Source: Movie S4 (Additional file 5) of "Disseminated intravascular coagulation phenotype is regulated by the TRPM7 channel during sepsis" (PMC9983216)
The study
The authors ask whether the TRPM7 cation channel plays a part in endothelial, platelet and neutrophil behaviour during endotoxemia, using cultured cells, mice, zebrafish, rats and patient samples.

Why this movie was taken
It belongs to a set of intravital retinal movies of anaesthetised female C57BL/6 mice given LPS (3 mg/kg i.p.), with or without carvacrol, used as a TRPM7 inhibitor. This mouse received LPS, then carvacrol (80 mg/kg i.p.) 1 h later, and was filmed 12 h after LPS. Single panel, scanning laser ophthalmoscope, region close to the optic nerve head. Grey: 638 nm reflectance, showing the optic nerve head and vessels (arterioles and venules). Red: injected anti-Ly6G-Alexa Fluor 647, labelling neutrophils. Acquired at 30 frames per second, in clips of 30 s; no clock or scale bar in the frames. The field of view of the instrument is 425 to 575 µm. An interaction was counted if it lasted over 1 s.

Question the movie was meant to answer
How do labelled neutrophils behave in the retinal vessels at this time under this treatment, and do any stay in contact with the vessel wall?

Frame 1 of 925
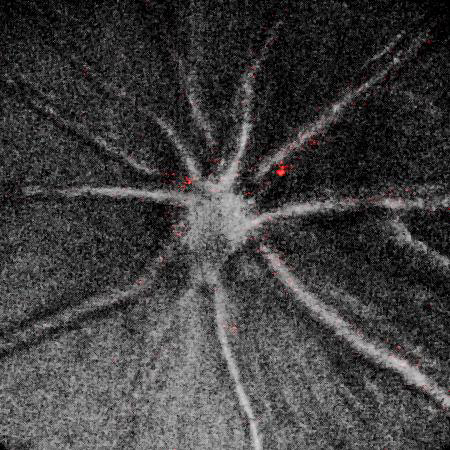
The retinal circulation enters and leaves the eye at the optic nerve head, the bright reflective hub here, with arterioles carrying blood outward and venules returning it along the radiating vessels. This frame alone does not tell the two apart. In a resting retina, neutrophils pass through these large vessels quickly and seldom touch the endothelium. In other work, LPS acting through TLR4 makes endothelial cells display selectins and ICAM-1, so neutrophils roll and then arrest through their integrins, mostly in venules. TRPM7, a channel that passes calcium and magnesium, may feed this activation. Carvacrol, given 1 h after LPS, tests that idea, although it also acts on other TRP channels.

Twelve hours into endotoxemia, the trunk vessels can still be followed outward from the disc, with no obvious break, but reflectance in one frame cannot report flow. Anti-Ly6G marks few candidate cells: one compact, strong signal lies beside a vessel just beyond the disc, probably a neutrophil, a weaker, fragmented one sits at the opposite disc margin, and a dim one lies beside the vessel below the disc. Fainter specks gather along some trunk vessels, so part of them is probably weak label carried in the blood. No vessel is lined with neutrophils, but whether any candidate is adhering, rolling or passing depends on whether it holds its place for more than 1 s.

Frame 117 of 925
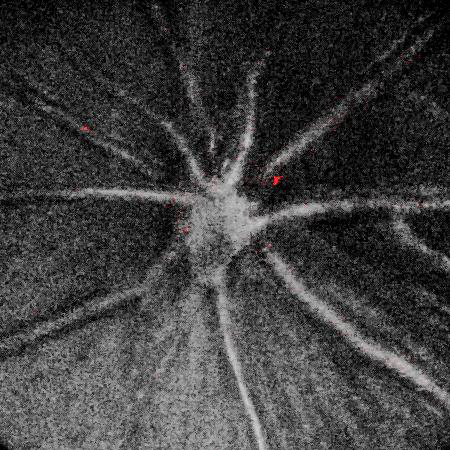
One neutrophil is interacting with the vessel wall by the study's criterion: the strong Ly6G signal beside the vessel stays visible for about 3.9 s, where a freely flowing cell would have cleared the field in a fraction of a second. It is not firmly arrested. It advances toward the disc at an even pace from the start, about 11 µm in all, roughly a cell diameter, or about 3 µm/s. That pace fits slow rolling, in which selectin bonds and partly activated integrins keep breaking and reforming under shear; at the rates reported elsewhere, crawling is usually far slower. Travel toward the disc suggests a venule, if flow is carrying the cell.

A dim signal beside the vessel below the disc also keeps one place for the same 3.9 s, perhaps a stationary neutrophil, although fixed background would look the same. The fragmented candidate at the opposite disc margin was not retained at its first position. Neutrophils in flow flash by on other trunks, and near the end a weak one covers about 90 µm in 0.13 s, probably carried in a small vessel. Carvacrol's effect cannot be judged from one cell.

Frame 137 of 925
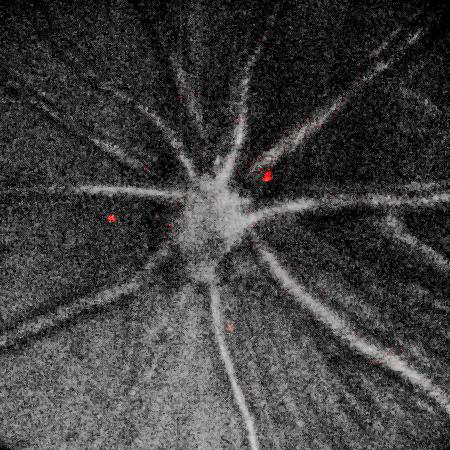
Two modes of neutrophil behaviour now appear together. Beside its vessel, the strongly Ly6G-labelled neutrophil keeps its hold, extending its contact to about 4.6 s. Over these 0.67 s, slow rolling at about 3 µm/s would advance it only 2 µm, so a pause, continued slow rolling and firm arrest look alike. A second neutrophil travels toward the disc between two visible vessels, covering about 100 µm in 0.4 s. It brakes sharply on the way: the first step runs at several hundred µm/s, the last ones at under 100 µm/s. A cell squeezing into a narrow capillary that reflectance does not show would do this without selectin bonds, though brief tethering is also possible.

The dim signal beside the vessel below the disc stays where it has been since the start, about 4.5 s, well over the 1 s criterion. It may be an arrested neutrophil, one already in tissue, or fixed background. Brief signals along this and other trunks suggest passing cells. Weak signal at the opposite disc margin recurs at shifting spots, more like background than one cell.

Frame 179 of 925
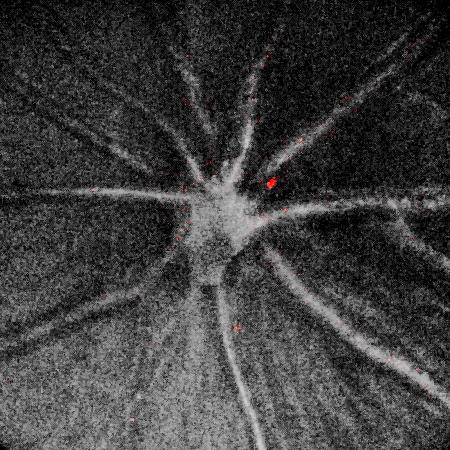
The strongly labelled neutrophil goes on rolling slowly, extending its contact to about 6 s. Relative to its vessel it advances about 5 µm toward the disc in 1.4 s, or 3–4 µm/s, the same pace as before, so its bonds to the endothelium, probably selectins with partly activated integrins, are still turning over.

The weak Ly6G signal beside the vessel below the disc persists and moves with that vessel, bringing its stay to about 5.9 s with no net travel. That is what integrin-mediated arrest would look like, though its weakness and slight offset from the vessel also fit a cell in a deeper capillary or already in tissue.

The fast neutrophil between the two vessels did not sweep through. It crept only about 15–20 µm in 0.33 s, turning off its line and dimming, then was gone, after about 0.7 s in all, below the 1 s criterion. Entering a narrower or deeper capillary would explain the slowing, the turn and the loss of signal together; a brief catch on endothelium remains possible.

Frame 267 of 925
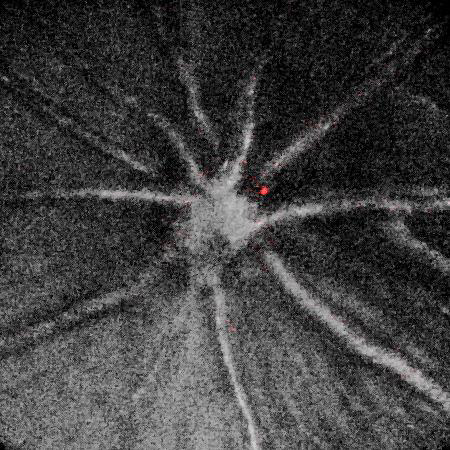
The strongly labelled neutrophil is still rolling slowly along endothelium rather than arresting. Its Ly6G signal creeps toward the disc in small, fairly even steps, about 10–11 µm in 2.9 s after allowing for eye movement. At 3–4 µm/s, this matches its earlier pace and makes firm arrest unlikely so far. Contact now totals about 8.9 s. Selectin bonds, perhaps with partly activated integrins, probably brake the cell without holding it. Its steady approach to the disc strengthens the case for a venule, and its constant offset from the reflective streak fits a cell sliding along the side wall.

The weak signal below the disc flickers around the detection limit but stays at the same place relative to its vessel, now for about 8.9 s. A stationary neutrophil is more likely than random noise, but adhesion inside the vessel, a position in tissue and fixed background cannot be separated. Scattered signals along the other vessels do not persist, so no accumulation is evident.

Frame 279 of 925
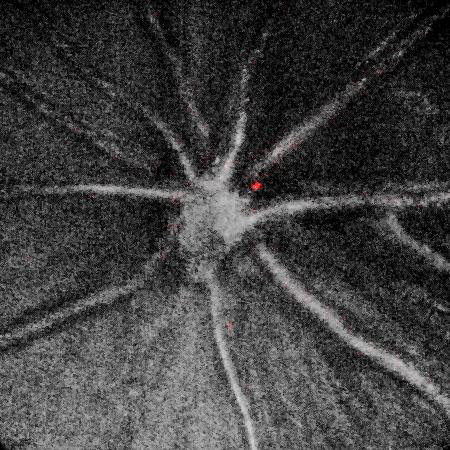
Neither persistent neutrophil visibly changed its behaviour over these 0.4 s. The strongly labelled cell keeps its position relative to the neighbouring vessels once eye movement is allowed for, bringing its contact to about 9.3 s. At its earlier pace it would have rolled only 1–2 µm, close to the retinal jitter, so this stretch neither supports nor weakens slow rolling. It does show that the cell was not released into the bloodstream: its adhesive bonds, probably selectins with partly activated integrins, still balance the drag of flow.

The weaker Ly6G signal below the disc drops out briefly, then returns at the same offset from its vessel, extending its persistence to about 9.3 s. Loss and return in one place fit a dim, stationary source near the detection limit better than successive passing cells. Faint signal also recurs at the opposite disc margin, but too diffusely to assign to a cell. No further neutrophil visibly joins the wall.

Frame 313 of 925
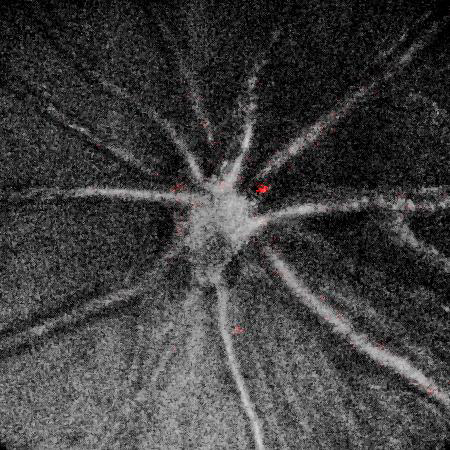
Both persistent neutrophils remain in place, and the strongly labelled one has slowed. After allowing for eye movement, its Ly6G signal advances only about 1–2 µm toward the disc over these 1.1 s, roughly 1 µm/s, where its earlier pace would have carried it about 4 µm. If integrins binding endothelial ICAM-1 are taking more of the load from selectins, the cell would brake like this; a local drop in flow would look the same. It has not stopped outright, so arrest is not shown. Contact now totals about 10.4 s, without release into flow.

The weaker signal below the disc fades and returns, moving with its vessel; its persistence reaches about 10.4 s, as expected for a dim stationary cell. Diffuse signal at the opposite disc margin recurs at changing spots, more like background than one adherent neutrophil. No additional cell clearly joins the wall.

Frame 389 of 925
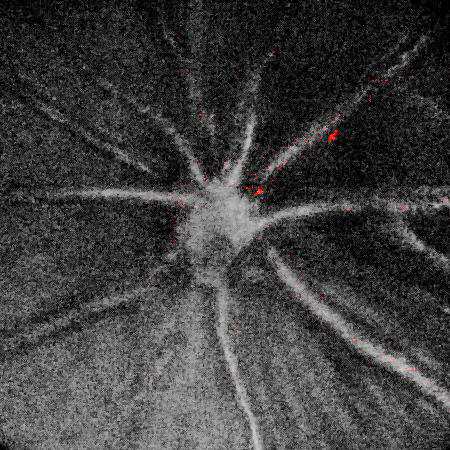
A new neutrophil is now rolling on the vessel wall. Its strong Ly6G signal appears abruptly, between one sampled image and the next, beside the same vessel as the first cell but about 85 µm farther from the disc, and it has stayed for about 1.3 s, meeting the criterion. Capture straight out of flow is the likeliest origin, though arrival from a deeper branch would look alike. It advances toward the disc by about 18 µm after allowing for eye movement, some 12–14 µm/s. That is about four times the first cell's early pace, as expected if fewer or shorter-lived selectin bonds are braking it. Two cells travelling the same way along one side strengthen the case for a venule, with the offset from the reflective streak probably marking its wall.

The first neutrophil, now in contact for about 12.9 s, moves on by 5–6 µm, then almost stops near the disc margin as its signal begins to weaken, perhaps through a change in depth. The weak signal below the disc keeps its place and mean strength, for about 12.9 s. Single flashes on other trunks are probably cells in flow.

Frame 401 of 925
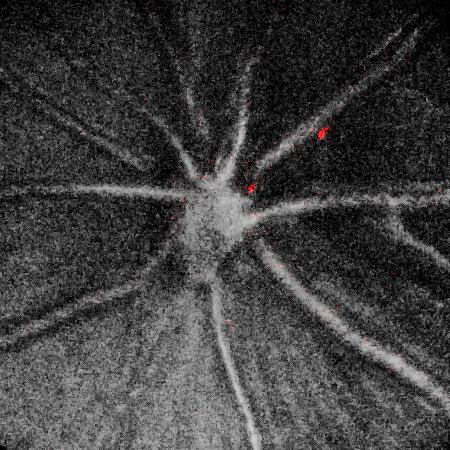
Both neutrophils rolling along the suspected venule keep their hold on the endothelium through these 0.4 s, extending contact to about 13.3 s for the cell near the disc and 1.7 s for the newly arrived one. The newer cell advances about 4 µm, near 10 µm/s, while the cell near the disc hardly moves, so the gap narrows. The stretch is too short to say whether the newer cell has begun to slow.

The contrast comes from another trunk vessel beside the disc, where a Ly6G signal appears within the reflective streak and is gone about 0.07 s later. It is probably a neutrophil carried in flow without lasting tethering, although a single sighting gives no speed or direction.

The weak signal below the disc recurs at its usual offset from its vessel, now for about 13.3 s, supporting a stationary cell, either adherent or in tissue.

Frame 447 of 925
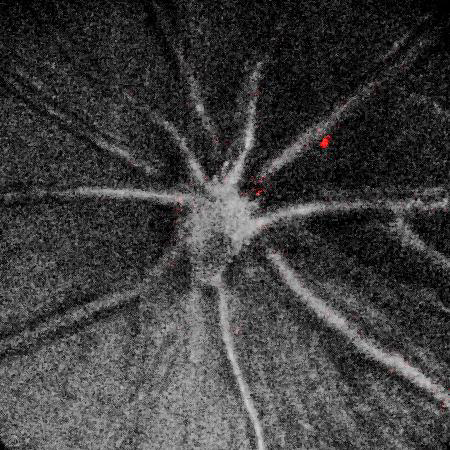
The outer neutrophil keeps rolling along the suspected venule and is slowing. Measured against nearby vessels, its strong, compact Ly6G signal advances about 7 µm toward the disc in 1.5 s, or 4–5 µm/s, roughly a third of its pace just after it appeared. More selectin bonds, or integrins beginning to engage ICAM-1, could be braking it; weaker local flow would look the same. Its contact now totals about 3.3 s.

The neutrophil nearest the disc shows no advance, while its Ly6G signal fades unevenly, flickering from a compact spot to specks and a small remnant in the same place. Fading without displacement argues against detachment and fits a cell moving out of focus, perhaps where the vessel dips into the nerve head. Its contact is about 14.9 s. The gap between the two narrows as the outer cell catches up.

The weak signal below the disc keeps its offset from its vessel for about 14.9 s, still suggesting a stationary cell.

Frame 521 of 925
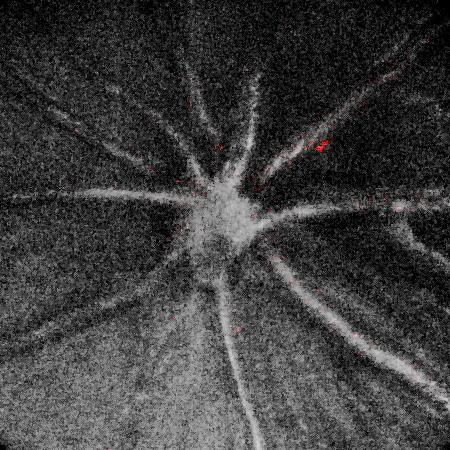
The outer neutrophil slows further on the suspected venule but does not arrest. Its Ly6G signal stays strong and creeps toward the disc by roughly 6–7 µm relative to nearby vessels in 2.5 s: about 3–4 µm/s at first, then 2–3 µm/s, compared with 12–14 µm/s just after it appeared. Contact totals about 5.7 s. Such braking is what other work describes when chemokine or selectin signalling extends the integrins and they bind ICAM-1, although weaker local flow remains possible.

The first neutrophil's signal sinks into specks near the disc margin within about the first half second, after some 15 s of contact; what recurs there later is barely above the faint label elsewhere in the vessel. No departing cell is seen, so detachment and descent out of focus into the nerve head cannot be separated.

On three other trunks, strong Ly6G signal appears once and is gone, probably neutrophils passing in flow. The dim cell below the disc remains stationary, at about 17.3 s.

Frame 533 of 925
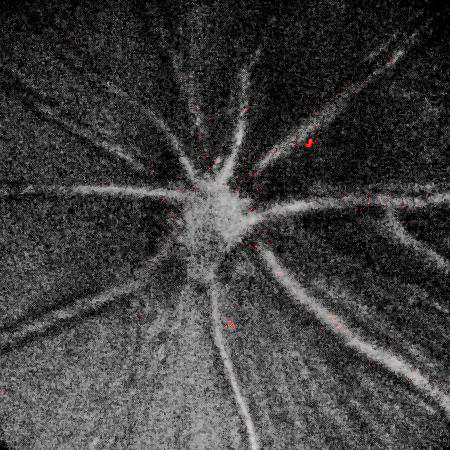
Flowing and braked neutrophils now pass side by side. One Ly6G-labelled cell, drawn out along the vessel, appears within the reflective streak next to the outer neutrophil and is gone about 0.07 s later, while the outer cell keeps its hold, extending contact to about 6.1 s. Blood is evidently still moving there, so stagnation along this vessel is unlikely to explain the outer cell's slowing. The faint Ly6G label accumulated along this vessel outlines a lumen roughly 25 µm across, centred on the streak. The braked cell tracks its edge, about 14 µm from the streak, so it is probably at the wall of this same vessel, held by selectins and perhaps engaged integrins. The cell's own shift, a few micrometres at most, lies within the eye movement here.

Another trunk also carries an equally brief neutrophil. Faint signal recurs where the first neutrophil faded, little stronger than elsewhere in the vessel, so that cell's fate stays open. The dim cell below the disc stays put for about 17.7 s.

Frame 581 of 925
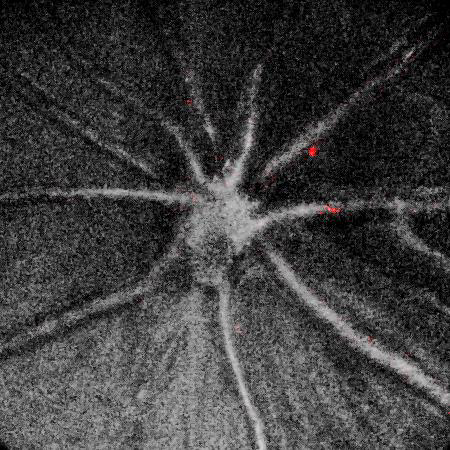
The outer neutrophil is still rolling on the suspected venule, and its braking has eased. Relative to nearby vessels, its compact Ly6G signal advances about 8–9 µm toward the disc in 1.6 s, or roughly 5 µm/s, compared with 2–3 µm/s before. Contact now totals about 7.7 s. The slowing was therefore not a one-way passage to arrest: the pace fluctuates. That is expected when a few selectin bonds, perhaps with integrins in a low-affinity state, form and break under shear, while firm ICAM-1 binding should have held the cell. A change in local flow could also contribute.

On the trunk vessel beside it, strong Ly6G signal appears within the reflective streak at the end, drawn out along the vessel. This is probably a neutrophil in flow, smeared by moving during the scan, though one sighting cannot exclude contact. Faint specks recur where the first neutrophil faded, too scattered to confirm its presence. The dim cell below the disc keeps its place, at about 19.3 s.

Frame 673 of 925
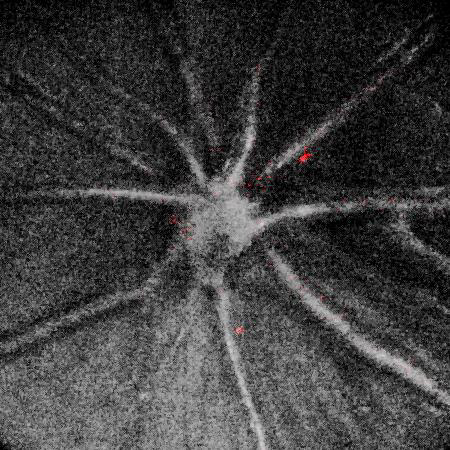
The outer neutrophil is still rolling slowly toward the disc, without arresting or letting go. Its Ly6G signal advances about 10–11 µm relative to nearby vessels in 3.1 s, or 3–4 µm/s, close to the first cell's early pace though on a part of the wall farther out; contact now totals roughly 10.8 s. Its bonds, probably mainly selectins, keep turning over, with integrins too weakly engaged to stop it. Its outline alternates between compact and ragged, which at this signal level is not evidence of spreading or crawling.

Flow delivers a small burst of neutrophils late in this stretch, with brief Ly6G signals on several trunks and between them. One covers about 70 µm in 0.2 s toward the dim cell below the disc and is lost some 25 µm short of it, so a small vessel probably leads there; that cell, stationary for about 22.4 s, may be lodged in or beside it. In the last 0.3 s a new signal appears at the opposite disc margin, several times above the usual background there, and recurs at one spot: perhaps another neutrophil being held, not yet past 1 s. The drawn-out neutrophil on the neighbouring trunk passed without countable interaction.

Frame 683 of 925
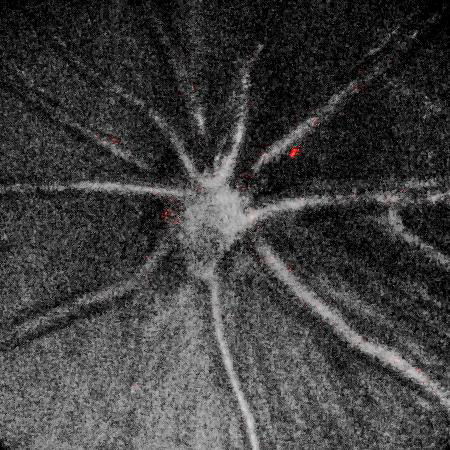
A third neutrophil is now probably being held, at the opposite disc margin. The Ly6G signal that appeared there shortly before recurs at one spot throughout, well above the local background, bringing its stay to about 0.6 s, still short of the 1 s criterion. Near it, a separate compact signal appears beside the vessel and is gone about 0.07 s later, probably a neutrophil carried by flow, although one sighting gives no direction and cannot exclude noise.

The outer neutrophil keeps its hold on the suspected venule, taking its contact to about 11.1 s. Its compact signal moves with the neighbouring vessels over these 0.33 s; at its recent pace it would have rolled only about 1 µm, so rolling and a pause cannot be told apart. Its sustained braking presumably depends on selectin bonds.

The dim signal below the disc thins to specks at its usual offset, then drops below detection. It has recovered from such dips before, so departure cannot be inferred. Specks where the first neutrophil faded are no stronger than elsewhere in that vessel.

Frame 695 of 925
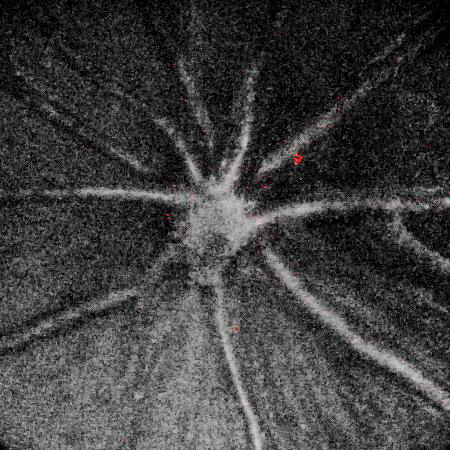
The neutrophil at the opposite disc margin has now probably met the 1 s criterion. Its weak Ly6G signal recurs at nearly one spot, several times above what that site showed earlier, for about 1 s since it appeared. Because it switched on abruptly, fixed background is unlikely; a dim cell slowed at the wall, perhaps slightly out of focus where the vessel bends over the disc rim, fits better.

The outer neutrophil stays tethered to the suspected venule, and its contact now totals about 11.5 s. Its Ly6G signal shifts together with the neighbouring vessels over these 0.4 s. At its recent pace it would have rolled only 1–2 µm, so continued rolling and a pause look the same, but adhesive bonds, probably selectins, still keep it from being released into flow.

The dim signal below the disc returns at its usual offset from its vessel and is clear again at the end, so its last fading was a detection dip rather than departure. At about 23.1 s, one stationary neutrophil remains a good explanation, either adherent or in tissue.

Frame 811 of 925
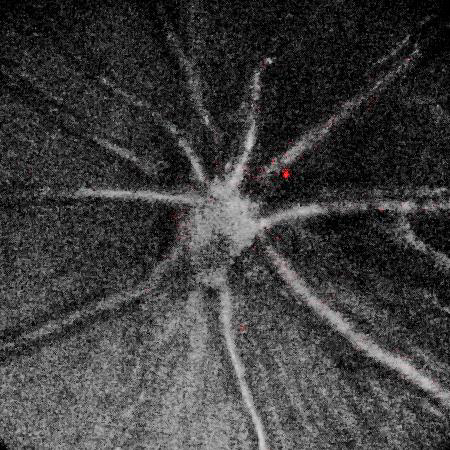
The outer neutrophil is still rolling and has picked up pace, so its bonds to the endothelium are turning over rather than maturing into arrest. Measured against nearby vessels, its Ly6G signal advances about 21–22 µm toward the disc over 3.9 s. That is about 5 µm/s at first and 6 µm/s later, up from 3–4 µm/s. Fewer selectin bonds or higher local shear nearer the disc could explain the rise. The cell holds a nearly constant offset from the reflective streak, as expected if the wall of a venule guides it. Contact totals about 15.4 s, with no sign of leaving the vessel.

The signal at the opposite disc margin lasts about 2 s in all, then sinks toward background near 24.3 s. A dim neutrophil that was held briefly and then released, or carried deeper over the disc rim, would do this; neither exit is seen. It probably counts as an interaction, but not as stable adhesion.

The dim signal below the disc flickers at its usual offset, now for about 27 s. Against the rolling cell it stays truly stationary, either adherent or in tissue.

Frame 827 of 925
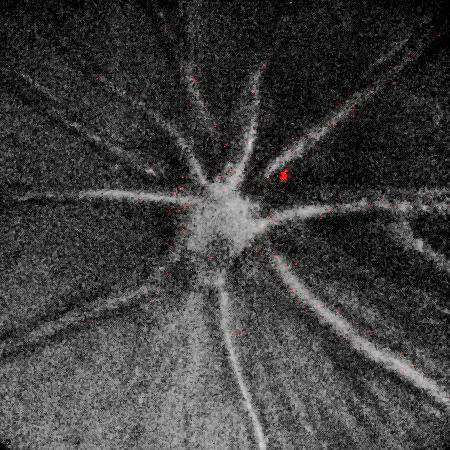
The outer neutrophil stays tethered to the suspected venule and keeps rolling, bringing its contact to about 15.9 s. It has come level with the inner end of the reflective streak, the place where the first neutrophil was when filming began, some 35 µm short of where that cell faded. Over these 0.53 s it advances about 4–5 µm toward the disc. That is at least its recent 5–6 µm/s and faster than the first cell's 3 µm/s on the same stretch of wall, though the interval is short. It has neither dimmed nor broken up, so its bonds to the endothelium, probably mainly selectins, still hold it against flow.

On the trunk vessel below it, faint Ly6G signal appears within the reflective streak, recurs slightly farther out 0.1 s later, and is gone by the end. These are probably passing neutrophils without countable contact; two weak sightings cannot establish one cell's direction or speed. The dim cell below the disc keeps its place, at about 27.5 s.

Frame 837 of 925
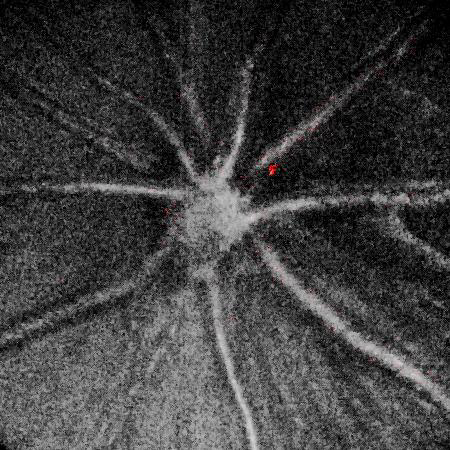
The outer neutrophil keeps its hold on the suspected venule, extending its contact to about 16.3 s. Its strong, compact Ly6G signal moves with the neighbouring vessels over these 0.33 s; at its recent pace it would have rolled only about 2 µm, within retinal jitter, so rolling and a pause look alike. Its bonds, probably mainly selectins, still resist flow this close to the disc.

On the trunk vessel below it, a stronger Ly6G signal appears within the reflective streak and is gone within 0.07 s, probably a neutrophil carried past without tethering. Faint specks recur ahead of the outer cell, near where the first neutrophil faded, but no more strongly than elsewhere in that vessel, so they give no evidence that the first cell is still there.

The dim signal below the disc sharpens, fades and returns at its usual offset from its vessel. At about 27.9 s, a stationary cell, adherent or in tissue, remains a good explanation. No new neutrophil visibly joins the wall.

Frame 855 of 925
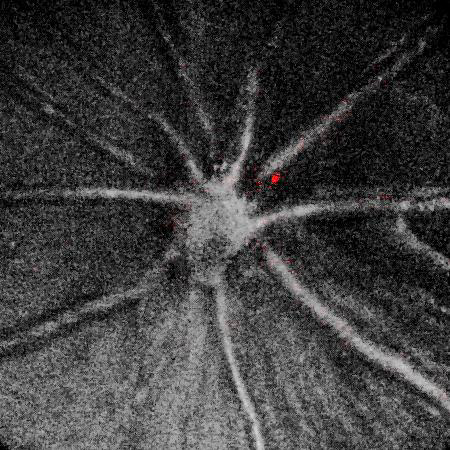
The outer neutrophil stays bound to the suspected venule and is rolling faster, with contact now totalling about 16.9 s. After allowing for eye movement, its Ly6G signal moves about 6 µm toward the disc in 0.6 s, near 10 µm/s, up from about 6 µm/s. It now covers this stretch of wall two to three times faster than the first neutrophil did. Position on the wall alone therefore does not set the pace: the two cells probably differ in how many bonds they form, or flow has changed since. The cell remains compact and strongly labelled, with no sign of arrest or release. Selectin bonds turning over under shear, with integrins only weakly engaged, remain the likeliest explanation.

Ahead of it, toward the disc, specks where the first neutrophil faded keep shifting and do not mark a cell. The dim signal below the disc flickers at its usual offset for about 28.5 s and is below detection at the end, as in earlier dips. Signal at the opposite disc margin gathers into a spot for about 0.1 s, then disperses, too briefly to count as an interaction.

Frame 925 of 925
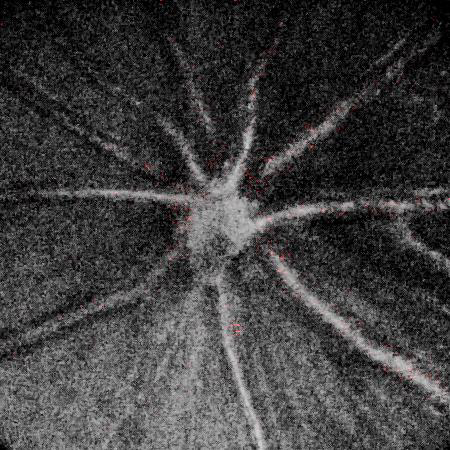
The outer neutrophil rolls on to the disc margin and is lost from view after about 18.8 s of contact, without having visibly arrested. Its Ly6G signal advances about 22–25 µm in roughly 1.9 s after allowing for eye movement, 12–13 µm/s, about four times the first cell's average over the same stretch. It then flickers between a compact spot and fragments over about half a second and is gone, within a few micrometres of where the first neutrophil faded. Two losses in one place favour a venule carrying both cells deeper into the nerve head, out of focus, over chance detachment, though release into flow remains possible. Its acceleration just before fits weakening adhesion or stronger shear near the disc. The scattered specks left at this site cannot identify either cell.

The dim signal below the disc persists to about 30.8 s, the whole clip, and is clear at the end: the best candidate for stable adhesion, unless it lies in tissue. In this clip wall contact is sparse and mostly rolling, probably selectin-mediated; whether carvacrol made it so needs LPS-only mice.

